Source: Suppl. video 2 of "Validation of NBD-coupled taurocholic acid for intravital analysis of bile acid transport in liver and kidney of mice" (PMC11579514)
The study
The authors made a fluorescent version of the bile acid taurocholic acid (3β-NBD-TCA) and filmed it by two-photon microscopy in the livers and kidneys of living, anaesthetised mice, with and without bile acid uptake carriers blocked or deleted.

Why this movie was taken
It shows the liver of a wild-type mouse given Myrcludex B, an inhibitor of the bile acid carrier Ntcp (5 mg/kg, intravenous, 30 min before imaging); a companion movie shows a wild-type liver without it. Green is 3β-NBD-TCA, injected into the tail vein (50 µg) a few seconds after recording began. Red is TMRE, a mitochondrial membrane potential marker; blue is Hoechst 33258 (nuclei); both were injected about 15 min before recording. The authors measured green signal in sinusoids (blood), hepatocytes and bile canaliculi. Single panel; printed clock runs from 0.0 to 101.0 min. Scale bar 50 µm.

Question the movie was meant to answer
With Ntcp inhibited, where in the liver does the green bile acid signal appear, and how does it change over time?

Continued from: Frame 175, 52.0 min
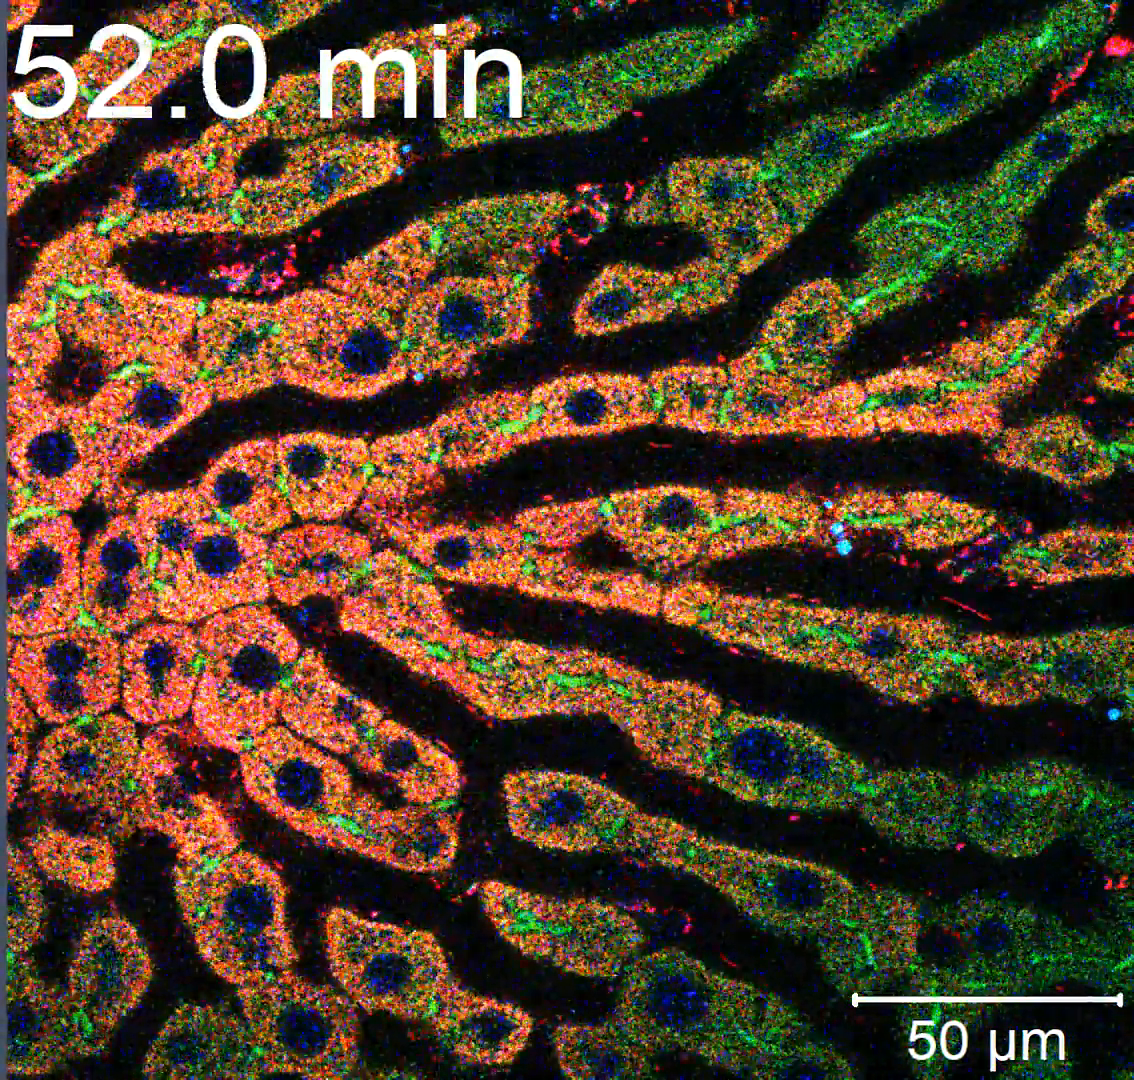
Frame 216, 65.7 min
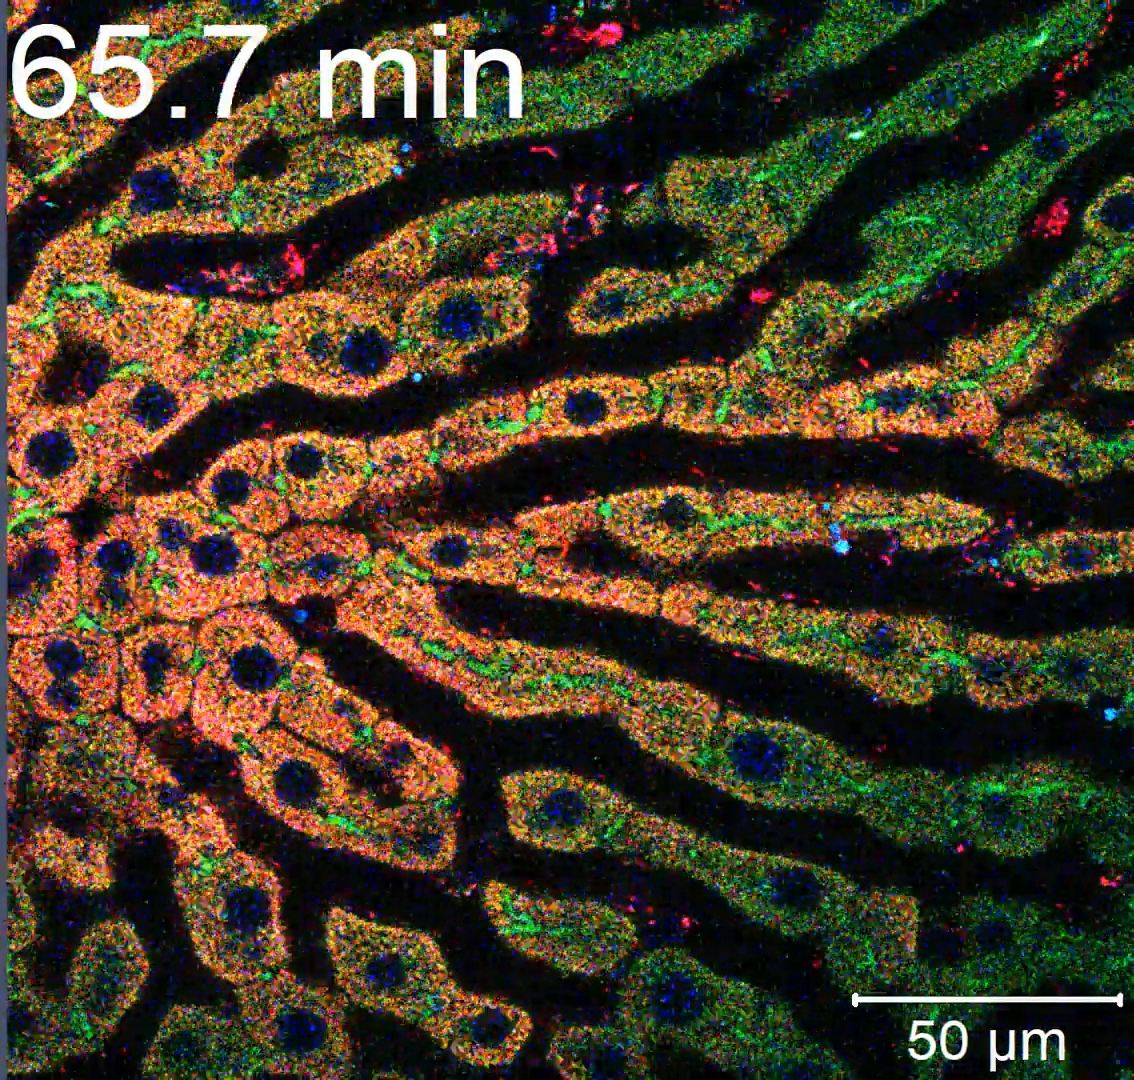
The hepatocytes stay on their clearance plateau. At closely matched depth, most of the same cells keep a residual 3β-NBD-TCA pool, the canaliculi follow the same narrow, tracer-rich courses with at most a slight loss of contrast, and the sinusoids remain dark. Any continued secretion is too slow to detect here, and there is still no visible reflux or bile stasis. TMRE keeps fading across the plates, proportionally more far from the convergence, probably from dye loss or bleaching, although mild depolarisation cannot be excluded.

The active component is now the sinusoidal immune population. One compact TMRE-rich cell moves about 75 µm along its sinusoid toward the convergence, roughly 6 µm/min, matching the earlier crawlers. Others appear in neighbouring sinusoids, so this is probably intravascular leukocyte patrolling, perhaps heightened by surgery or laser exposure. The tracer bolus spread the opposite way, so this cell is probably crawling upstream, which passive drift cannot explain; liver iNKT cells are known to crawl independently of blood flow (PMC4438604).

From 58.7 min, compact cells also appear beside a stationary, probable Kupffer cell. None is separate there at 65.7 min; contact, overlap and departure cannot be distinguished, so engulfment is not shown.

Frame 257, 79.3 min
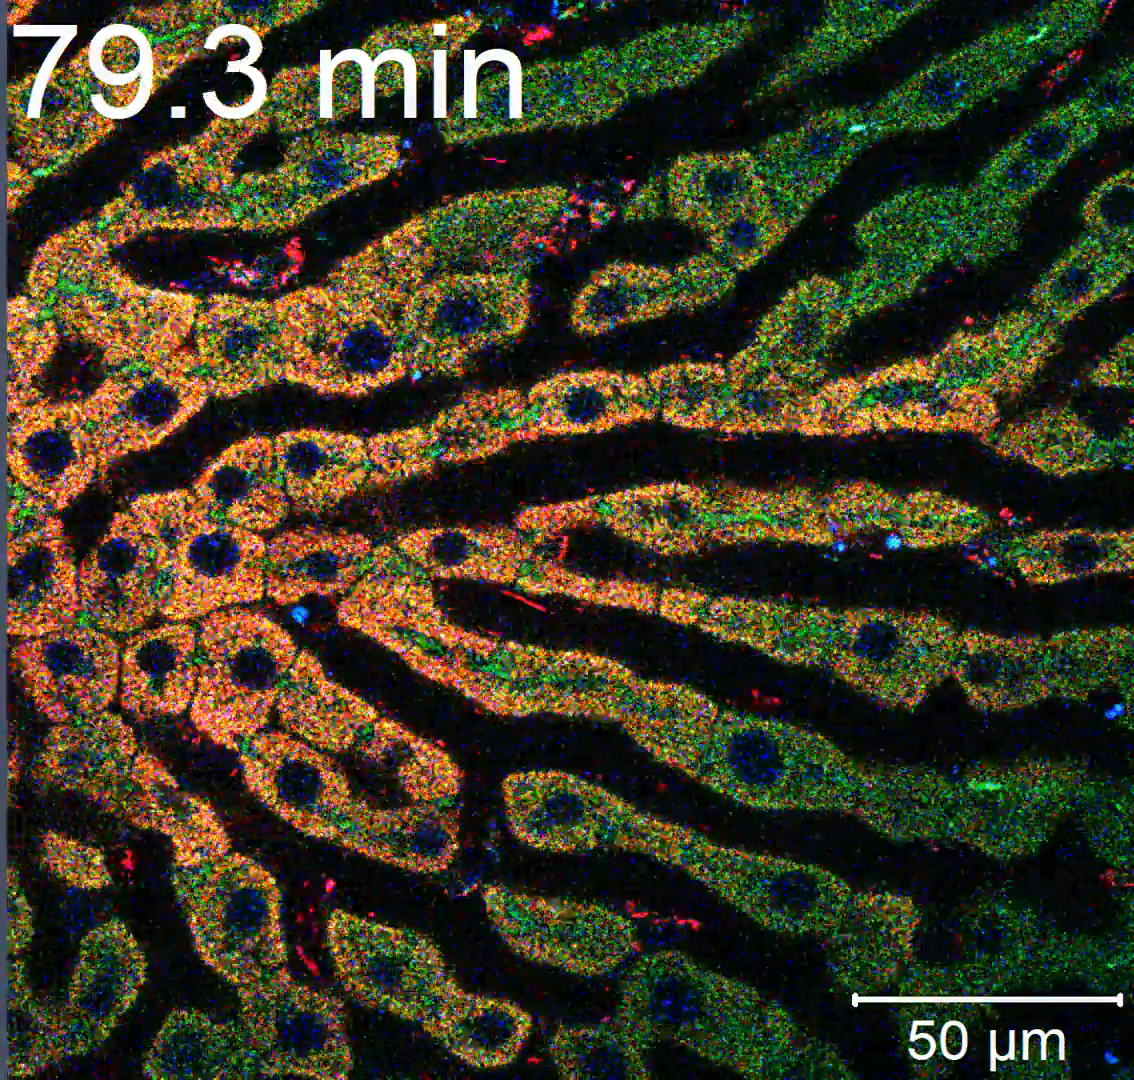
The canaliculi are now losing their tracer, so the apparent plateau is ending on the bile side. They keep their narrow courses, but fade steadily from about 67 min: at similar depth their contrast over cytoplasm falls from nearly its mid-recording level at 65.7 min to about 60% by 74–79 min, most strongly far from the convergence. Depth drift alone is therefore an unlikely cause. Hepatocyte cytoplasm changes little and keeps a diffuse signal, if anything lower far from the convergence. Bile drainage probably now exceeds a dwindling secretory supply, leaving a bound or poorly exported pool, although bleaching may contribute. Sinusoids remain dark, so reflux into blood is not visible.

TMRE fades further across the plates, proportionally more far from the convergence, and hepatocytes look intact.

The compact TMRE-rich cell, probably a leukocyte, crawls about 30 µm farther toward the convergence by 73 min (roughly 4 µm/min), nearly stops until about 78 min, then is no longer visible there. Such pausing fits adhesive crawling better than passive flow. From about 73 min, more TMRE-rich cells appear in sinusoids close to the convergence, while the probable Kupffer cells stay put.

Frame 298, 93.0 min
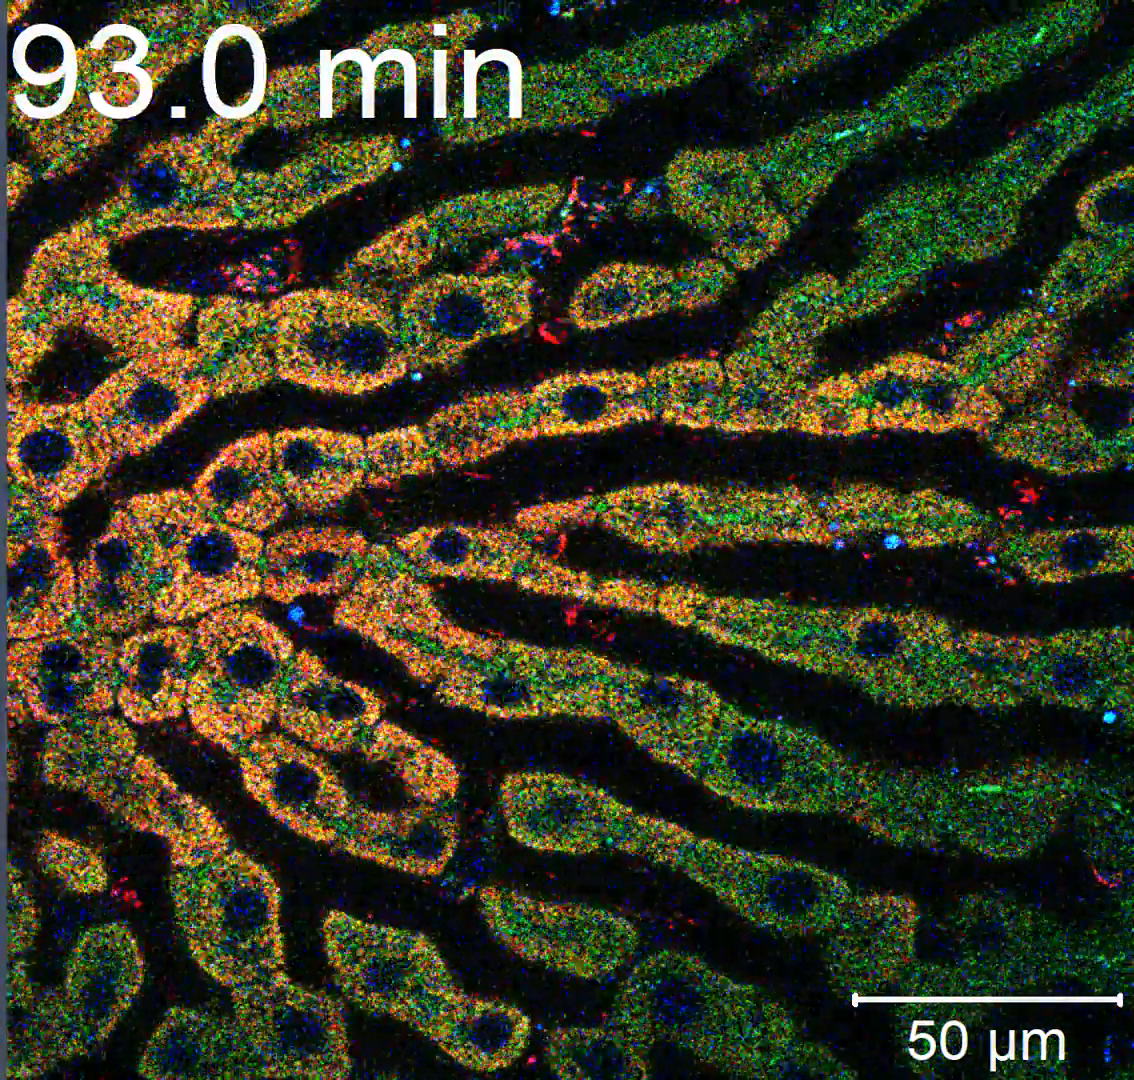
The canaliculi have now lost most of the tracer contrast they held in mid-recording. At similar depth it slips from about 60% of that level at 79.3 min to a little under half at 86–90 min, then levels off to 93.0 min. Faint central tracks remain in several plates, and a few short segments far from the convergence stay tracer-rich. Hepatocyte cytoplasm shows no clear further loss near the convergence and a slight one far from it, where the signal is now the lower. Any remaining secretion is therefore slow and no longer keeps the canaliculi filled. Sinusoids stay dark, with no visible reflux. TMRE continues to fade slowly but persists, so many mitochondria probably remain polarised.

Immune cells keep moving. TMRE-rich bodies at successive positions in one sinusoid, probably one leukocyte, advance about 35–40 µm toward the convergence (roughly 3 µm/min), slower than earlier crawlers and against the presumed blood flow. The probable Kupffer cells hold their places while their outlines change, through either surface remodelling or the depth shift.

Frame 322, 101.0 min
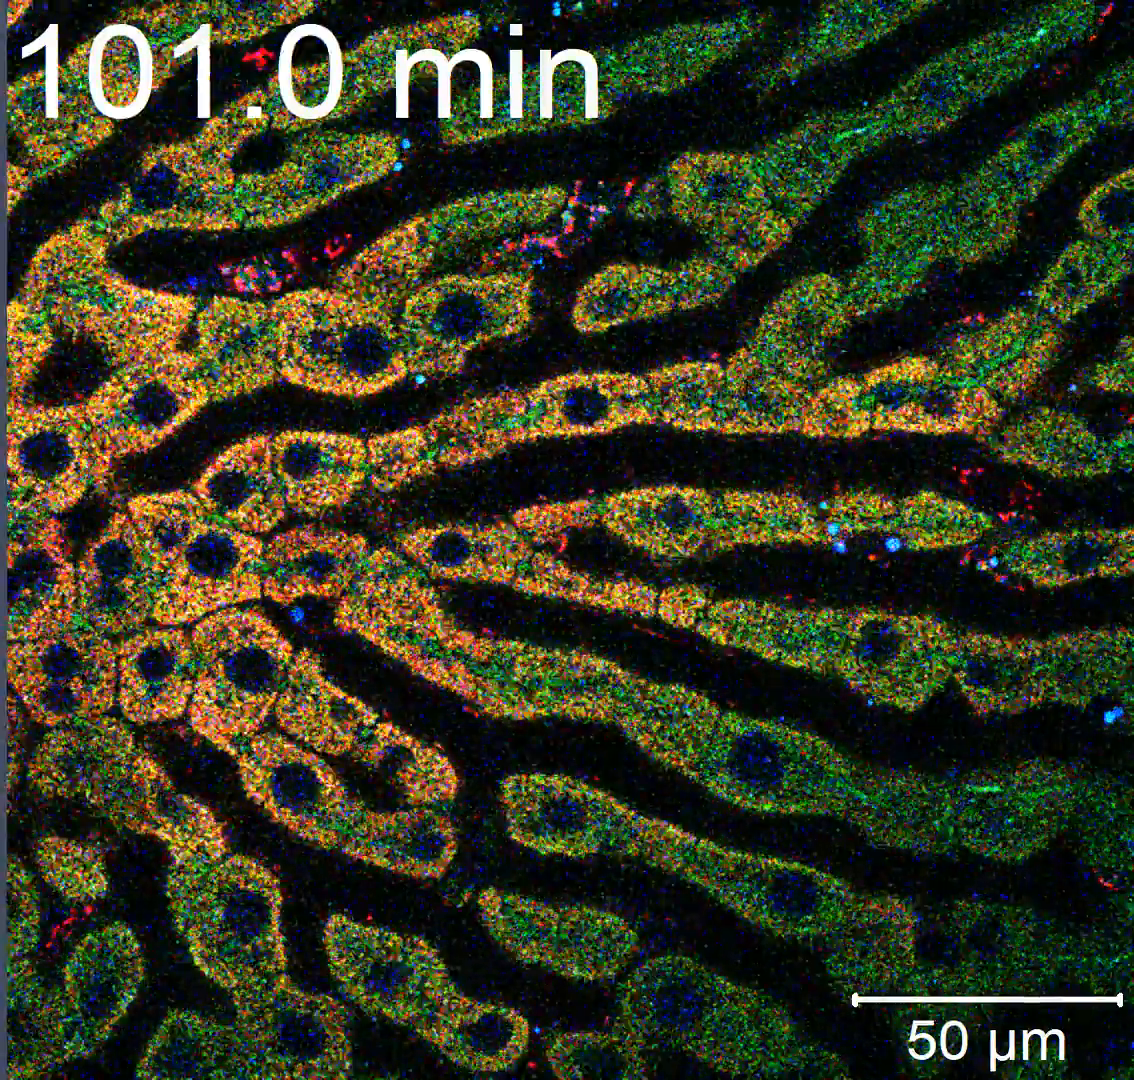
The hepatocytes end the recording with a stable cytoplasmic signal, beside canaliculi that have largely emptied. The cytoplasm changes no more than the depth wobble, notably around 98.3 min, would explain. Canalicular contrast holds at a little under half its mid-recording level: weak central tracks and a few brighter short segments far from the convergence persist at 101.0 min. Binding or very slow export could hold a tracer residue, but autofluorescence that grew during imaging could mimic one, since cells near the inflow brighten similarly in the companion liver whose uptake was almost blocked. Sinusoids stay dark. Hepatocyte TMRE is still present but has fallen by about two fifths near the convergence and three fifths or more far from it since 0.0 min, so dye loss or bleaching must be weighed against partial depolarisation.

In one sinusoid, more TMRE-rich material appears beside a probable Kupffer cell from about 98 min; an extending process, an arriving leukocyte or a depth change could explain it. The other main sinusoidal cluster stays put.

Overall, with Ntcp targeted, tracer still passed from blood into hepatocytes within minutes, then into canaliculi over tens of minutes. Oatp carriers probably sufficed.

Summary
Hepatocytes form plates between blood-filled sinusoids. They take bile acids up from blood and secrete them into canaliculi, the sealed channels between neighbouring cells. At 0.0 min the tissue had no distinct tracer, and TMRE showed polarised mitochondria. 3β-NBD-TCA entered the sinusoids at 0.3–0.4 min, first at the plate convergence and then outward, so the convergence is probably the periportal, inflow side. Hepatocytes loaded at once and peaked at 3–4 min, while blood signal fell by half by 3.0 min and three quarters by 7.7 min. To about 21 min the cells dimmed while canaliculi stood out increasingly, an opposite trend that fits active export, probably by Bsep.

Cytoplasmic signal then stayed nearly flat to 101.0 min. Canaliculi kept their contrast to about 65 min, then lost over half of it by 86–90 min. This holds at similar depth, so focus drift is unlikely to be the main cause. There was no visible return to blood or canalicular widening. TMRE fell by roughly two fifths near the convergence and three fifths or more far from it; it also falls in the companion livers, so dye loss or bleaching is likely, though partial depolarisation is possible.

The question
With Ntcp targeted, the bile acid appeared first in sinusoidal blood (0.3–0.4 min), then in hepatocyte cytoplasm (rising by 0.7 min, peak 3–4 min), then increasingly in canaliculi (3–21 min; clear to about 65 min, fading by 79 min). Myrcludex B did not visibly slow this: blood tracer halved by about 3 min here and slightly later in the untreated companion movie. Without Oatp1a/1b, blood cleared more slowly; with Oatp1a/1b missing and Myrcludex B given, hepatocytes barely loaded and blood stayed rich in tracer for over 100 min. So Myrcludex B does block Ntcp transport in that setting, and Oatp carriers probably explain uptake here. In Ntcp-knockout hepatocytes, sodium-independent taurocholate uptake likewise persists (PMC4657468). Each condition is one movie, with display scaling unknown, so small rate differences cannot be judged.

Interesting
1. Hepatocytes far from the convergence load more tracer by 3–8 min, then lose it faster; their tracer signal is level with the others by 21–28 min and lower at the end. They hold less TMRE throughout, which makes them look tracer-rich. Higher periportal TMRE is known in mouse liver (PMC10902380) and fits the inflow direction. Moderate confidence, because imaging depth is uneven. Test with depth-corrected stacks, then glutamine synthetase and E-cadherin staining of the same region.

2. Compact TMRE-rich cells move along sinusoids toward the convergence at roughly 3–6 µm/min, sometimes pausing, against the direction in which the tracer bolus spread. They are probably crawling leukocytes; liver iNKT cells crawl independently of flow at about 10 µm/min (PMC4438604). High confidence in movement, moderate in its upstream direction, low in identity. Test with CXCR6, Ly6G or CX3CR1 labels, flow-tracking beads and lower laser dose.

3. The cytoplasmic signal that remains to 101.0 min may not all be tracer. It exceeds the 0.0 min background, but hepatocytes near the large vessel brighten by a similar amount in the companion liver with uptake almost blocked. Growing autofluorescence, slow uptake, binding or metabolism could contribute. Low confidence in a retained tracer pool near the convergence. Test with an uninjected, equally imaged liver, and mass spectrometry of tissue and bile.

